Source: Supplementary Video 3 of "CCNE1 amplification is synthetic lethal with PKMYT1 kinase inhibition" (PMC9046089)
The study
The authors look for weaknesses of cells with extra cyclin E (CCNE1), and test RP-6306, an inhibitor of PKMYT1, a kinase that negatively regulates the cell-cycle kinase CDK1.

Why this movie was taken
It is one of four matched movies (parental or CCNE1-overexpressing cells, with or without RP-6306). This one shows parental (WT) FT282-hTERT TP53 R175H human fallopian tube cells, without CCNE1 overexpression, in 500 nM RP-6306. Single panel, greyscale. The signal is a PCNA chromobody fused to TagRFP; its localisation pattern is used to tell cell-cycle stages, and nuclear envelope breakdown marks entry into mitosis. Deconvolved wide-field, maximum projection of 7 sections 2 µm apart, 20x objective. Imaging began immediately after drug addition, one frame every 10 min for 23 h. Cells were then fixed, and a γH2AX (DNA damage marker) image of the same field is appended as the final frame, so that frame is not PCNA. No clock or scale bar is visible in the frames seen; methods give 0.330 µm per pixel, but whether the file keeps this scale is unsure.

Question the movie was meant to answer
How do these cells progress through the cell cycle and division during treatment, and what is their γH2AX signal at the end?

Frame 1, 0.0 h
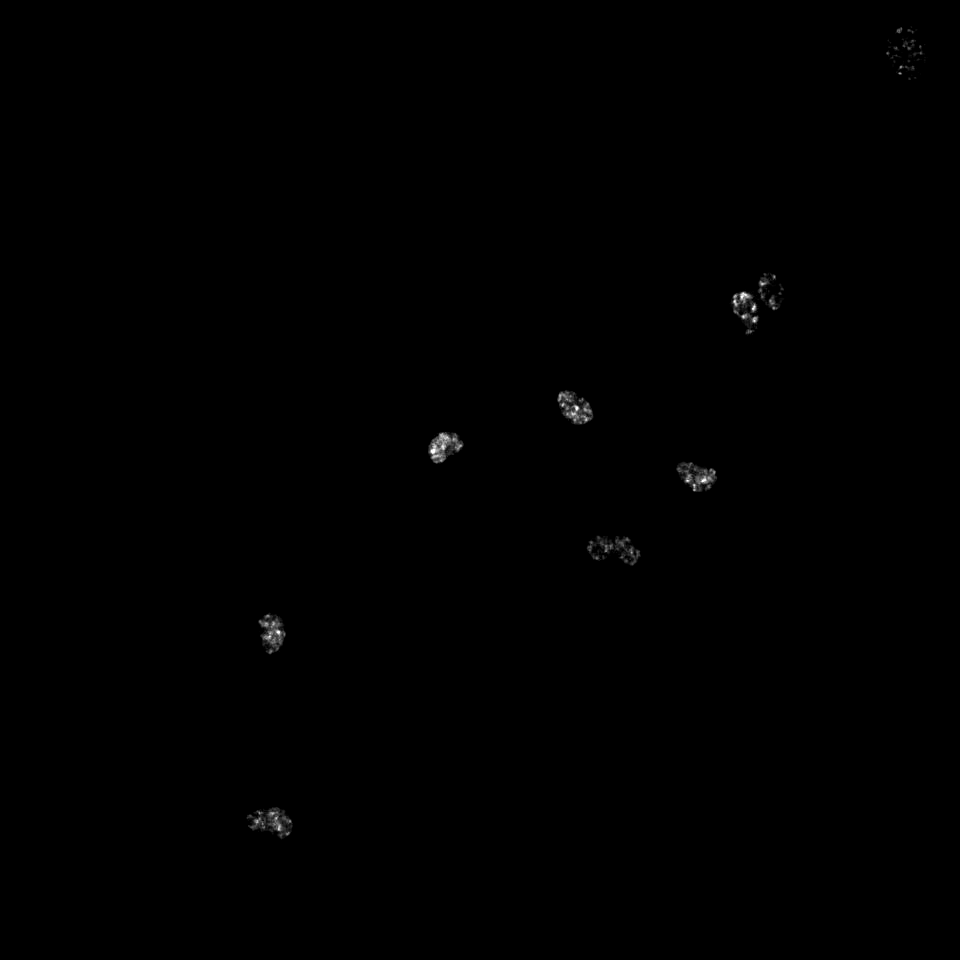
These are TP53-mutant human fallopian tube cells, seen only through a PCNA chromobody that binds endogenous PCNA in the nucleus. PCNA is the sliding clamp that holds DNA polymerases on the template. In other cells carrying this kind of chromobody it forms small diffuse foci in early S, larger foci around nucleoli in mid S and peripheral foci in late S, and loses its last focus at entry to G2 (PMC3447815). PKMYT1 and WEE1 hold cyclin B–CDK1 inactive by phosphorylating it until replication is complete. RP-6306 has just removed the PKMYT1 part of that brake, so the test is whether cells with normal cyclin E still finish S phase before the nuclear envelope breaks down, or enter mitosis early and damage their DNA.

Every cell shown is in interphase: PCNA is confined to about nine nuclei, and none has spilled it into the cytoplasm. Most nuclei are finely speckled, with dark gaps that are probably nucleoli, which would fit S phase, although deconvolution can exaggerate the grain. Two neighbouring nuclei carry coarser, partly peripheral clumps with gaps between them, a pattern one frame cannot stage, since it could mean the first origins firing or the last chromatin replicating. One dim, two-lobed profile could be a misshapen nucleus or two touching nuclei, perhaps sisters. No nucleus is plainly smooth, as G2 would be, so most or all of these cells may be in S phase, and the drug has had no time to act.

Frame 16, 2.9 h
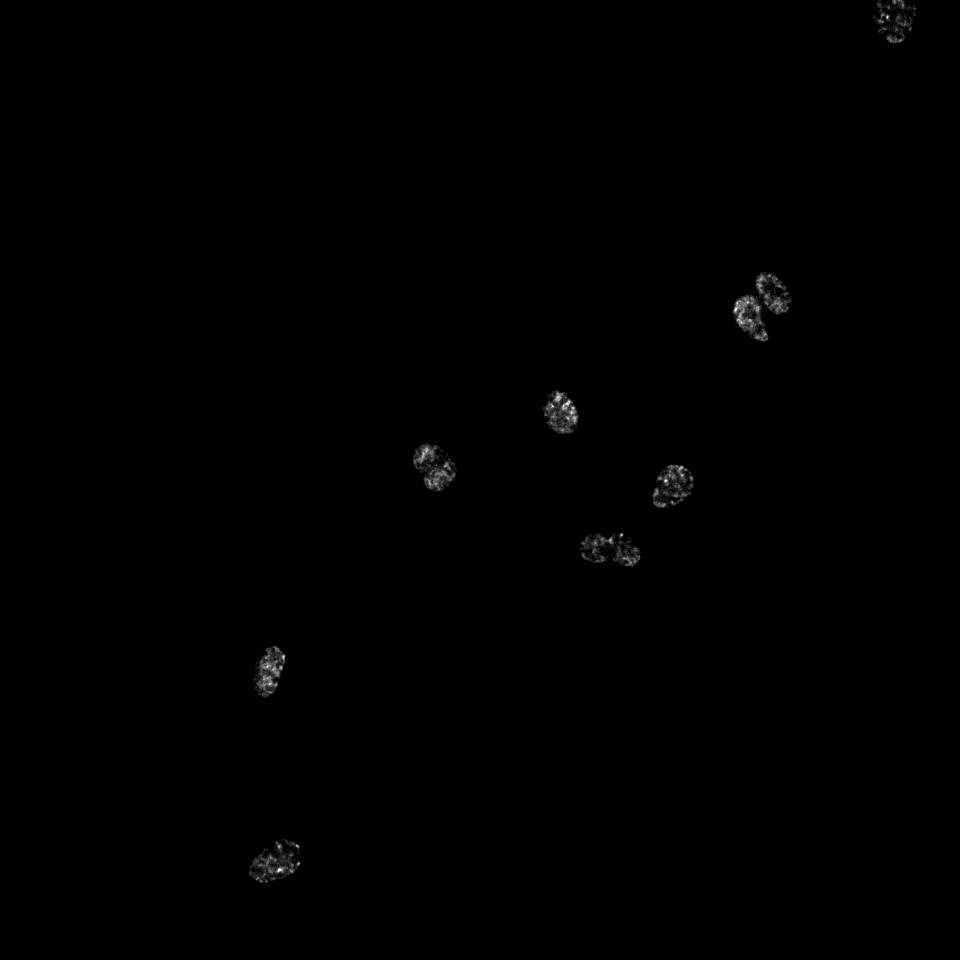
Two and a half hours of PKMYT1 inhibition (15 intervals of 10 min) have not visibly pushed any of these cells into mitosis. All nine PCNA profiles can be followed, and none spills its signal into the cytoplasm. WEE1, which also phosphorylates CDK1, probably still holds cyclin B–CDK1 in check, although the result says less because no cell is clearly in G2.

The clearest change is in the neighbouring pair, whose coarse PCNA clumps give way to a finer, more even pattern while their combined signal roughly doubles. Unloading at the end of S phase should do the reverse, leaving fewer foci on an evenly filled nucleus. Gaps that fill as signal rises fit clamps loading at more and more origins, so these cells are probably still early in S phase. Both nuclei also spread, so shape and focus contribute.

Elsewhere, nuclei brighten when compact and dim when spread, which probably reflects shape and focus more than PCNA level. One nucleus has become cleft without visible envelope breakdown, probably by folding. The older two-lobed profile persists unseparated, so it remains unresolved.

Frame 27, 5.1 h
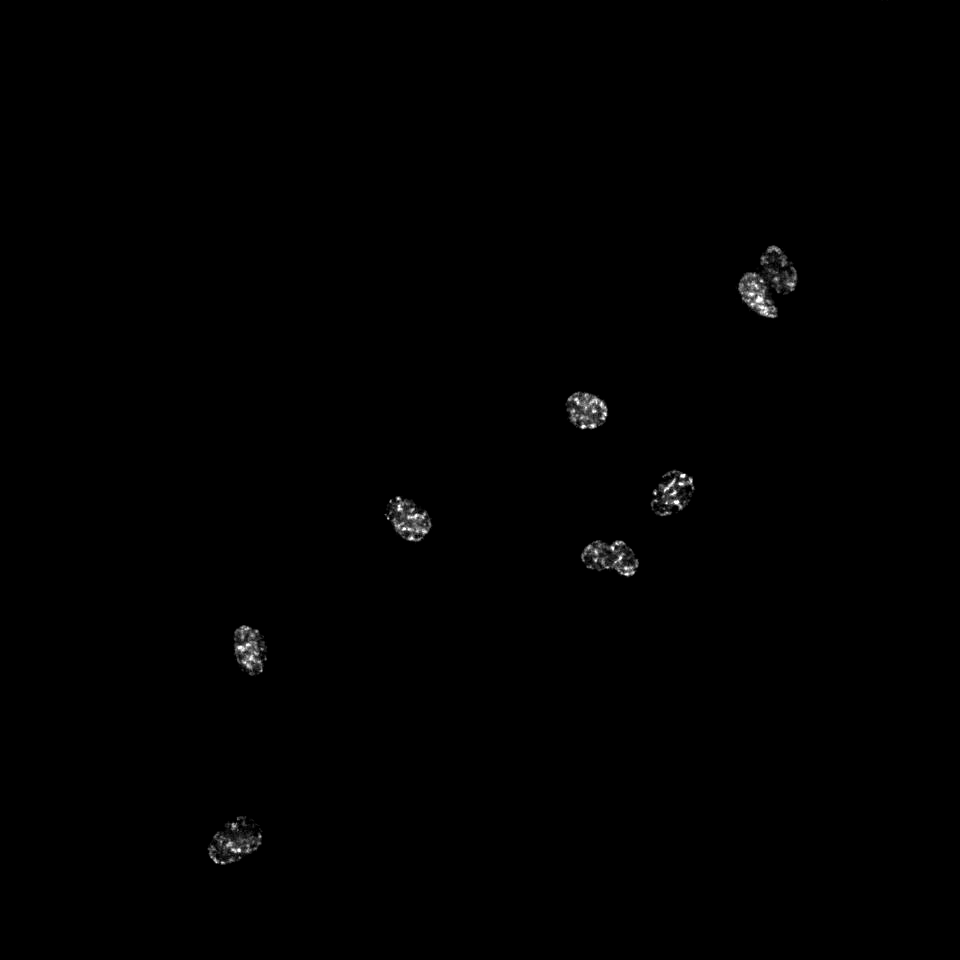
PKMYT1-inhibited cells are still replicating rather than entering mitosis. In the nucleus just above and beside the two-lobed profile, fine PCNA speckles progressively become a few large, elongated clumps with emptier space between them. That steady change in a nucleus of similar size fits clamps concentrating on late-replicating heterochromatin, so this cell has probably moved from mid to late S. The central nucleus now has discrete, rounded foci and may be heading the same way, though it also changes shape.

The cleft nucleus rounds out, then compacts with PCNA still inside, supporting folding rather than envelope breakdown. Both lobes of the unresolved profile gain foci from about 3.7 h (at 10 min per frame), as expected for one lobed nucleus or synchronous sisters. In the neighbouring pair, one nucleus is dimmer and finer-grained and the other brighter and clumpier, but their combined signal keeps rising, as expected while clamps are still loading in S phase. The uppermost cell leaves the field without visibly dividing, and no remaining nucleus loses its envelope, so CDK1 is apparently still restrained.

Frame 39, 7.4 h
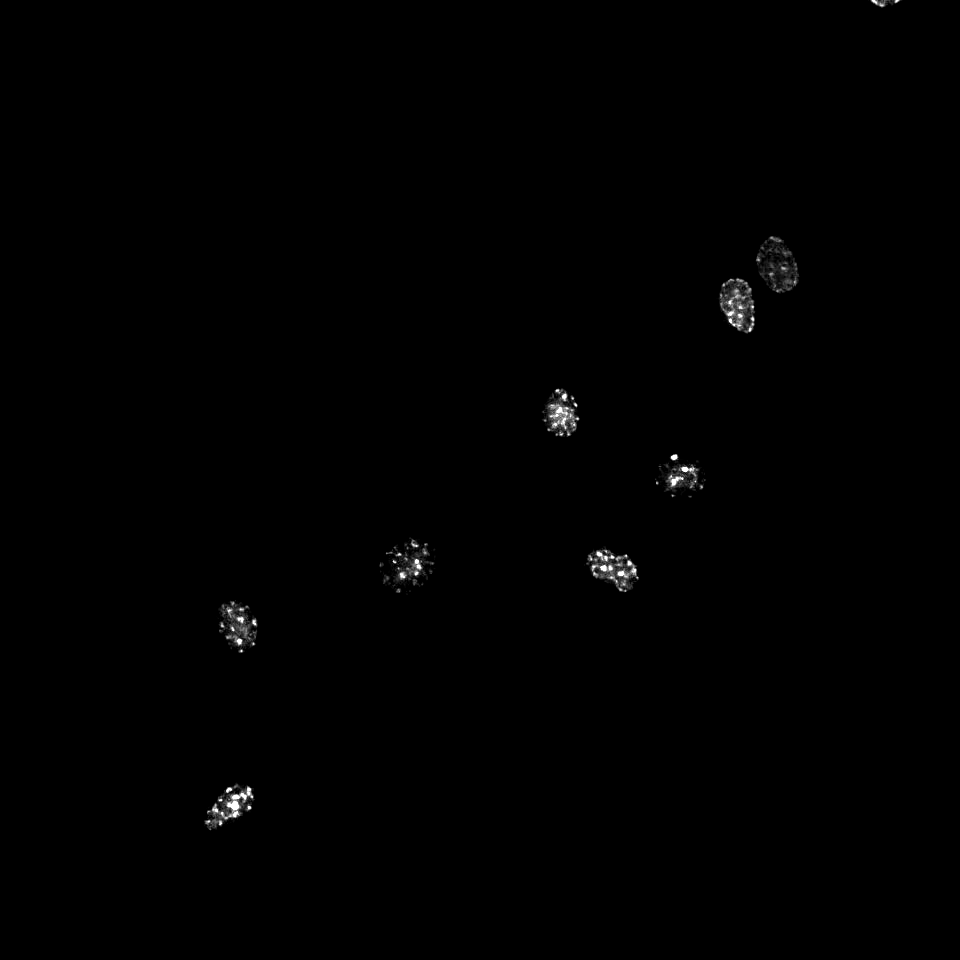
Replication is moving toward late S across much of this population, and PKMYT1 loss still has not visibly forced mitosis. In the cell already called late S, PCNA has collapsed by about 5.2 h (at 10 min per frame) into a few large clumps with little signal between them. Its outline fades too, but the clumps persist for over an hour. Envelope breakdown should instead dissolve the foci and spread PCNA through the cell, so this is probably clamps held at late-replicating heterochromatin. Two other nuclei, one to its left and the lowest one, also trade fine speckle for fewer, coarser foci, though changes in shape and focus could add to this. The two lobes of the unresolved profile coarsen together around 5.7 h, consistent with a shared replication programme.

In the neighbouring pair, the dim nucleus looks finer and more even than its partner, but it keeps small puncta, so it is more likely in S phase than in G2. Its partner moves apart and shows discrete internal and rim foci, placing it in S phase too. With no clear G2 cell in the field, the intact nuclei still say little about how well WEE1 alone restrains CDK1.

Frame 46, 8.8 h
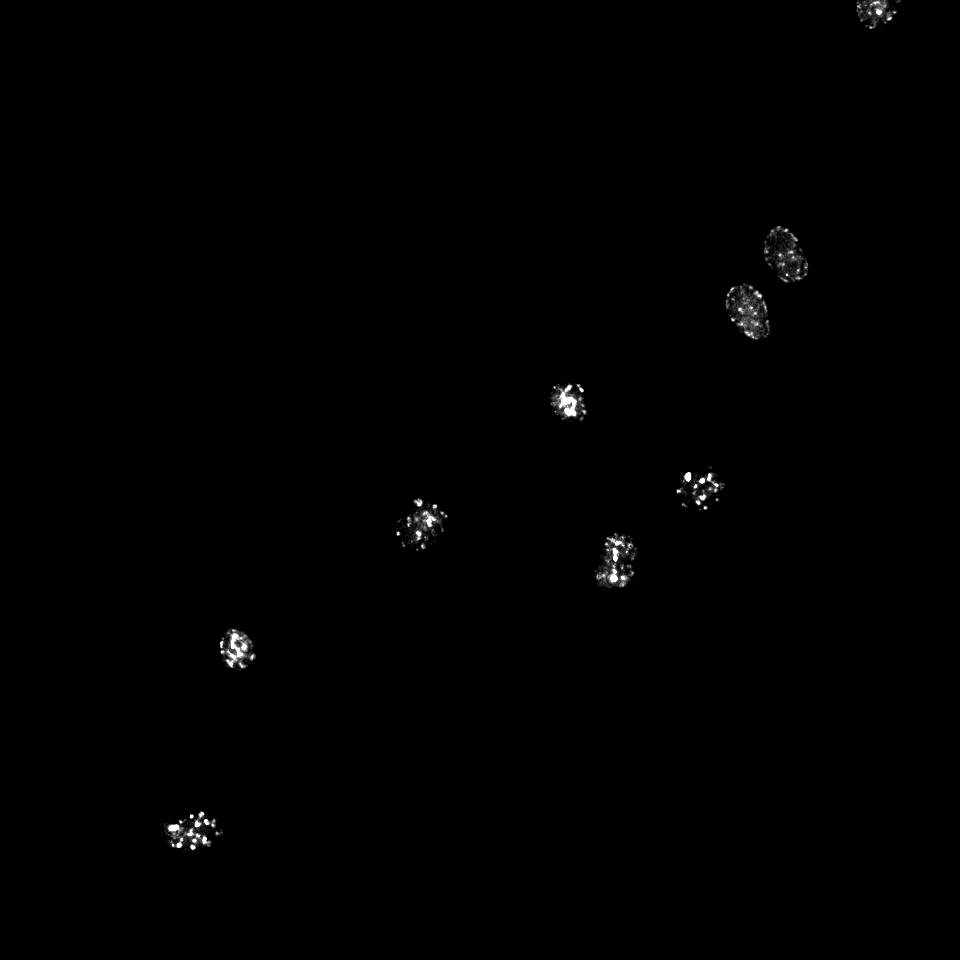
The replicating cells keep moving into late S with their nuclei intact, so seven and a half hours without PKMYT1 (at 10 min per frame) have not visibly forced premature mitosis. In the central nucleus, fine PCNA foci merge over the interval into thick clumps curved around a dark gap, as expected when clamps concentrate on late-replicating heterochromatin, perhaps beside a nucleolus. The lowest nucleus resolves into separate bright foci as it rounds and spreads, and the nucleus above it coarsens too, though compaction adds to its brightness. The cell that reached late S first still holds discrete clumps, so its late replication has lasted about two and a half hours.

In the neighbouring pair, the brighter nucleus spreads slightly and dims only a little, while small rim and internal puncta stand out in both nuclei. Clamps are therefore still loaded, and these cells look like slower members of the same S-phase group rather than G2 cells. The two-lobed profile turns as a unit without separating, favouring one lobed nucleus. A nucleus with foci also enters at the top.

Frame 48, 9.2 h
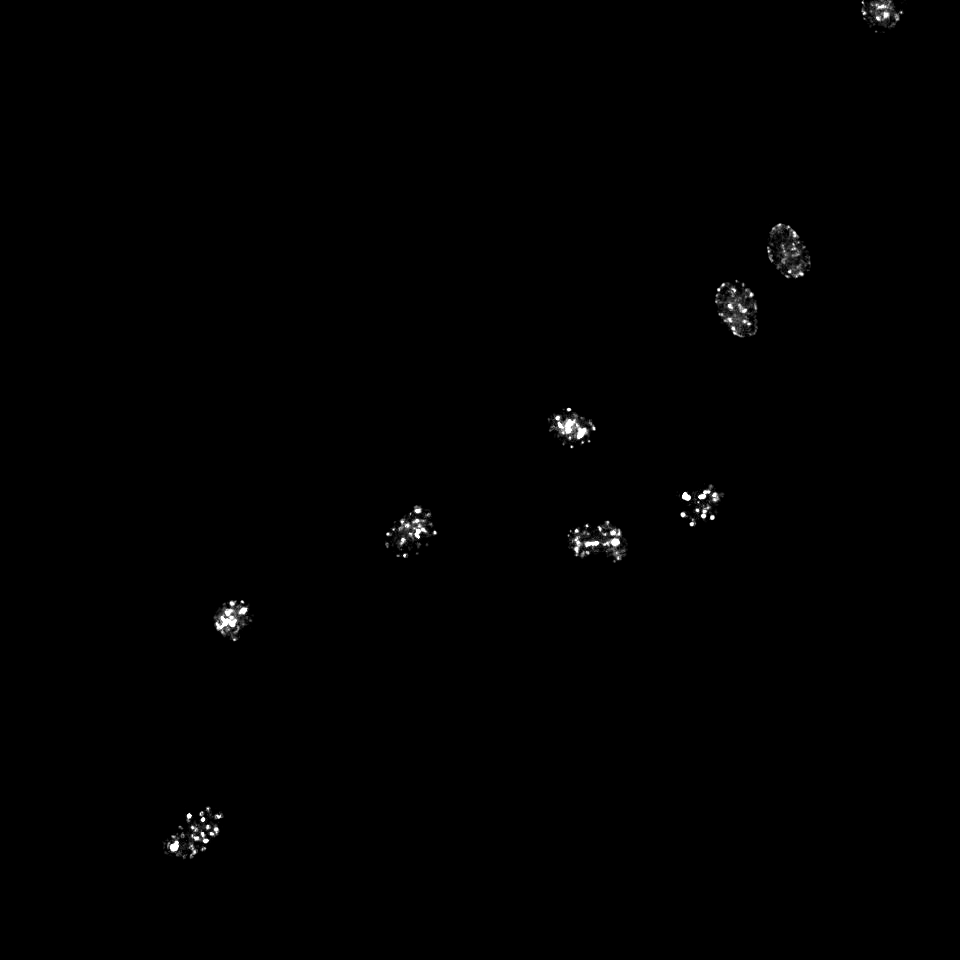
These cells are still replicating, and over these 20 minutes none breaks down its nuclear envelope. PCNA stays in foci inside every nucleus, and the cell that reached late S first still holds its large clumps, so late replication continues without a visible CDK1-driven entry into mitosis.

The most informative change is in the two-lobed profile, which swings roughly a quarter turn in 20 minutes with both lobes moving together. A bright PCNA streak runs along the axis through the waist before and after the turn, which strengthens the case for one constricted nucleus over two touching sisters. The streak may be clamps on heterochromatin along an envelope fold. It is unlikely to be an anaphase bridge, because both lobes keep the foci of S phase, and PCNA largely leaves mitotic chromosomes in other cells.

In the neighbouring pair, the lower nucleus shows more distinct internal and rim puncta, as expected while S phase continues there, though a focus change could contribute.

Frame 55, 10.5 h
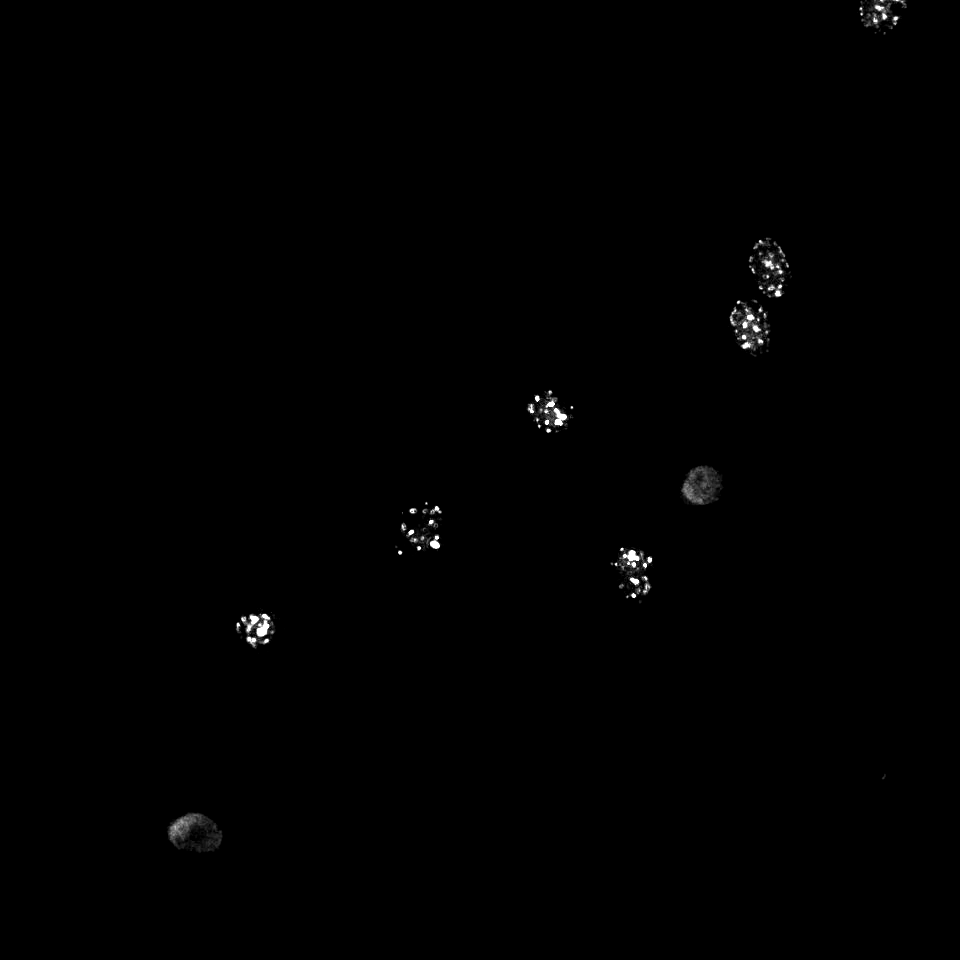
Two PKMYT1-inhibited cells have now finished replicating and entered G2. The cell that reached late S first keeps its large PCNA clumps until 8.3 h (at 10 min per frame), has only a few remnants by 8.7 h, and is evenly filled by 8.8 h; the lowest cell makes the same change almost in step. Clamps are unloaded as the last forks finish, leaving PCNA free in the nucleoplasm. The signal stays within smooth, nucleus-sized outlines, with a dark gap in the lowest one that is probably a nucleolus, so this is not envelope breakdown. Both cells therefore visibly completed S phase before any mitosis, and can now test whether WEE1 alone delays CDK1.

The neighbouring pair instead gains larger, brighter foci as it moves from mid toward late S. The nucleus left of centre is also reduced to sparse clumps around an emptier middle. The two-lobed profile loses its axial streak, but its lobes remain together and in S phase.

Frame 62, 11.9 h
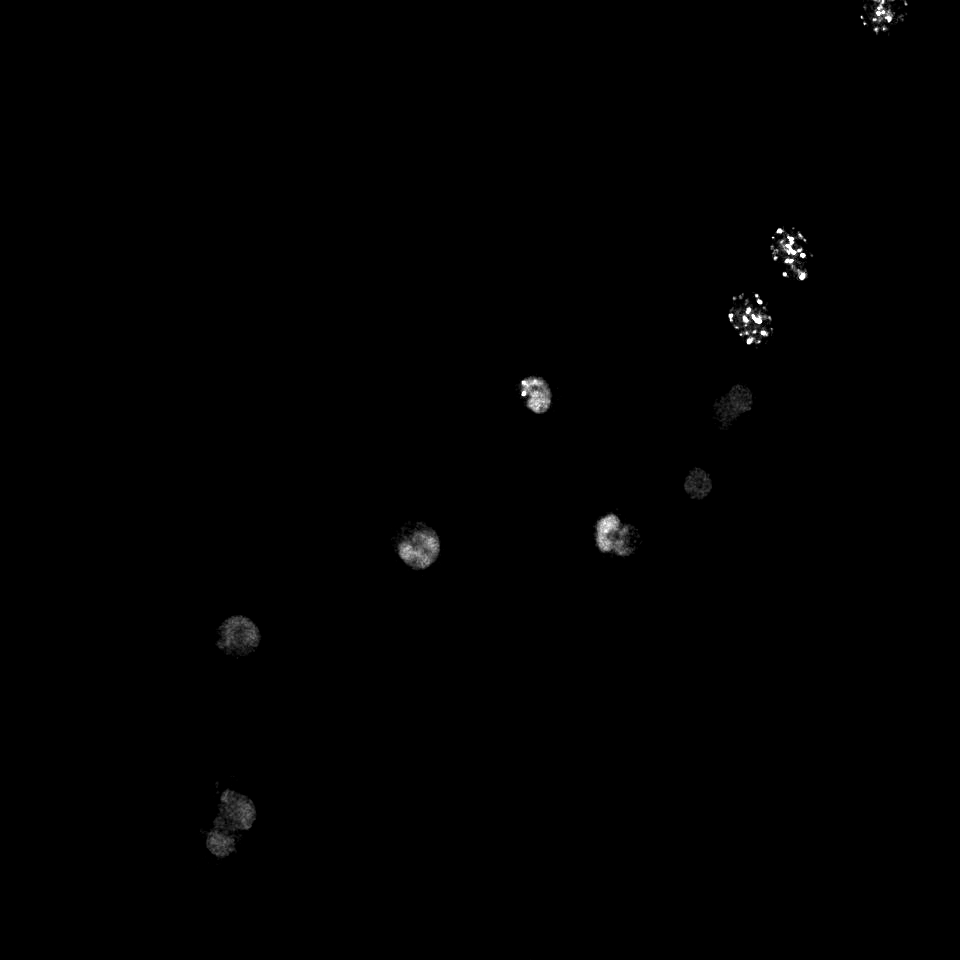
The first two PKMYT1-inhibited cells now enter mitosis and divide, both after their replication foci had cleared. In the cell that reached late S first, PCNA is still confined to a compact nucleus at 9.3 h (at 10 min per frame). By 9.5 h it fills a larger, dim, round cell, as expected once envelope breakdown frees it, and two daughters are apart by 9.8 h. The lowest cell rounds, pinches and separates by 10.0 h. Neither visibly stalls, and both split into two, so spindle assembly and cytokinesis probably worked.

From the last PCNA focus to envelope breakdown took only 40–50 minutes. The same interval is about 2.3–3.3 h in five cells of the matched untreated movie, and averaged 129 minutes in HeLa cells (PMC3447815). WEE1 may therefore hold CDK1 mainly until replication ends, with PKMYT1 providing most of the delay afterwards.

Four more cells are ending S phase: the two nuclei at left and the two-lobed profile become smooth, while the central nucleus keeps a few foci. Both lobes clear close together, again suggesting shared timing. The neighbouring pair remains in late S.

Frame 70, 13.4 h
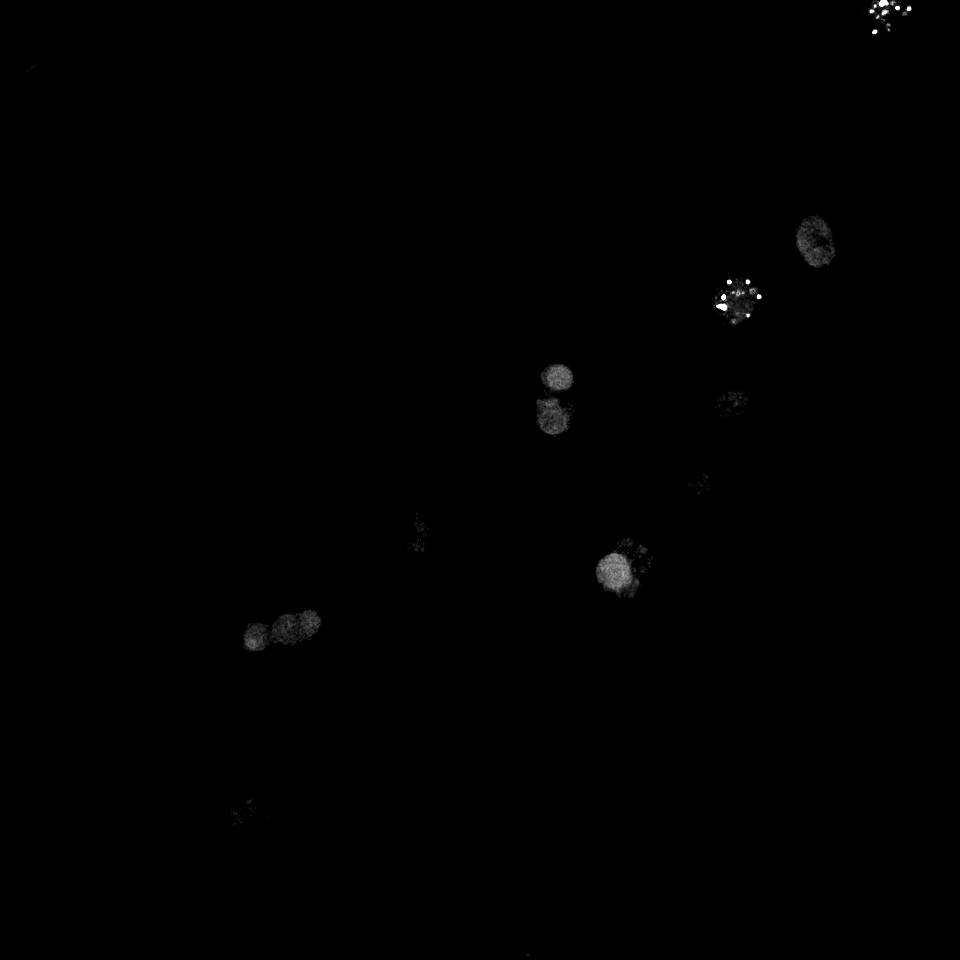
Four more PKMYT1-inhibited cells enter mitosis after their replication foci have cleared, so replication still finishes before CDK1 is released. The central cell shows it best: it keeps a few foci at 10.2 h (at 10 min per frame), holds PCNA in a compact nucleus until 10.8 h, rounds up with PCNA spread throughout by 11.0 h, and has split in two by 11.5 h. That puts G2 at about 50 minutes, with a mitosis of roughly ordinary length. The cell left of centre breaks down its envelope about 40 minutes after its last focus and divides by 10.7 h.

The two-lobed profile becomes one round mitotic cell by 10.7 h, so the lobes shared a cytoplasm; a binucleate cell now fits as well as one lobed nucleus. It ends as a bright body beside dim, irregular ones. The leftmost cell leaves three bodies in a row, perhaps a multipolar division or a blebbing daughter.

One of the neighbouring pair clears its foci by 11.5 h and enters G2; its partner keeps a few. The earlier daughters fade, probably through flattening and low G1 PCNA, though cell loss is not excluded.

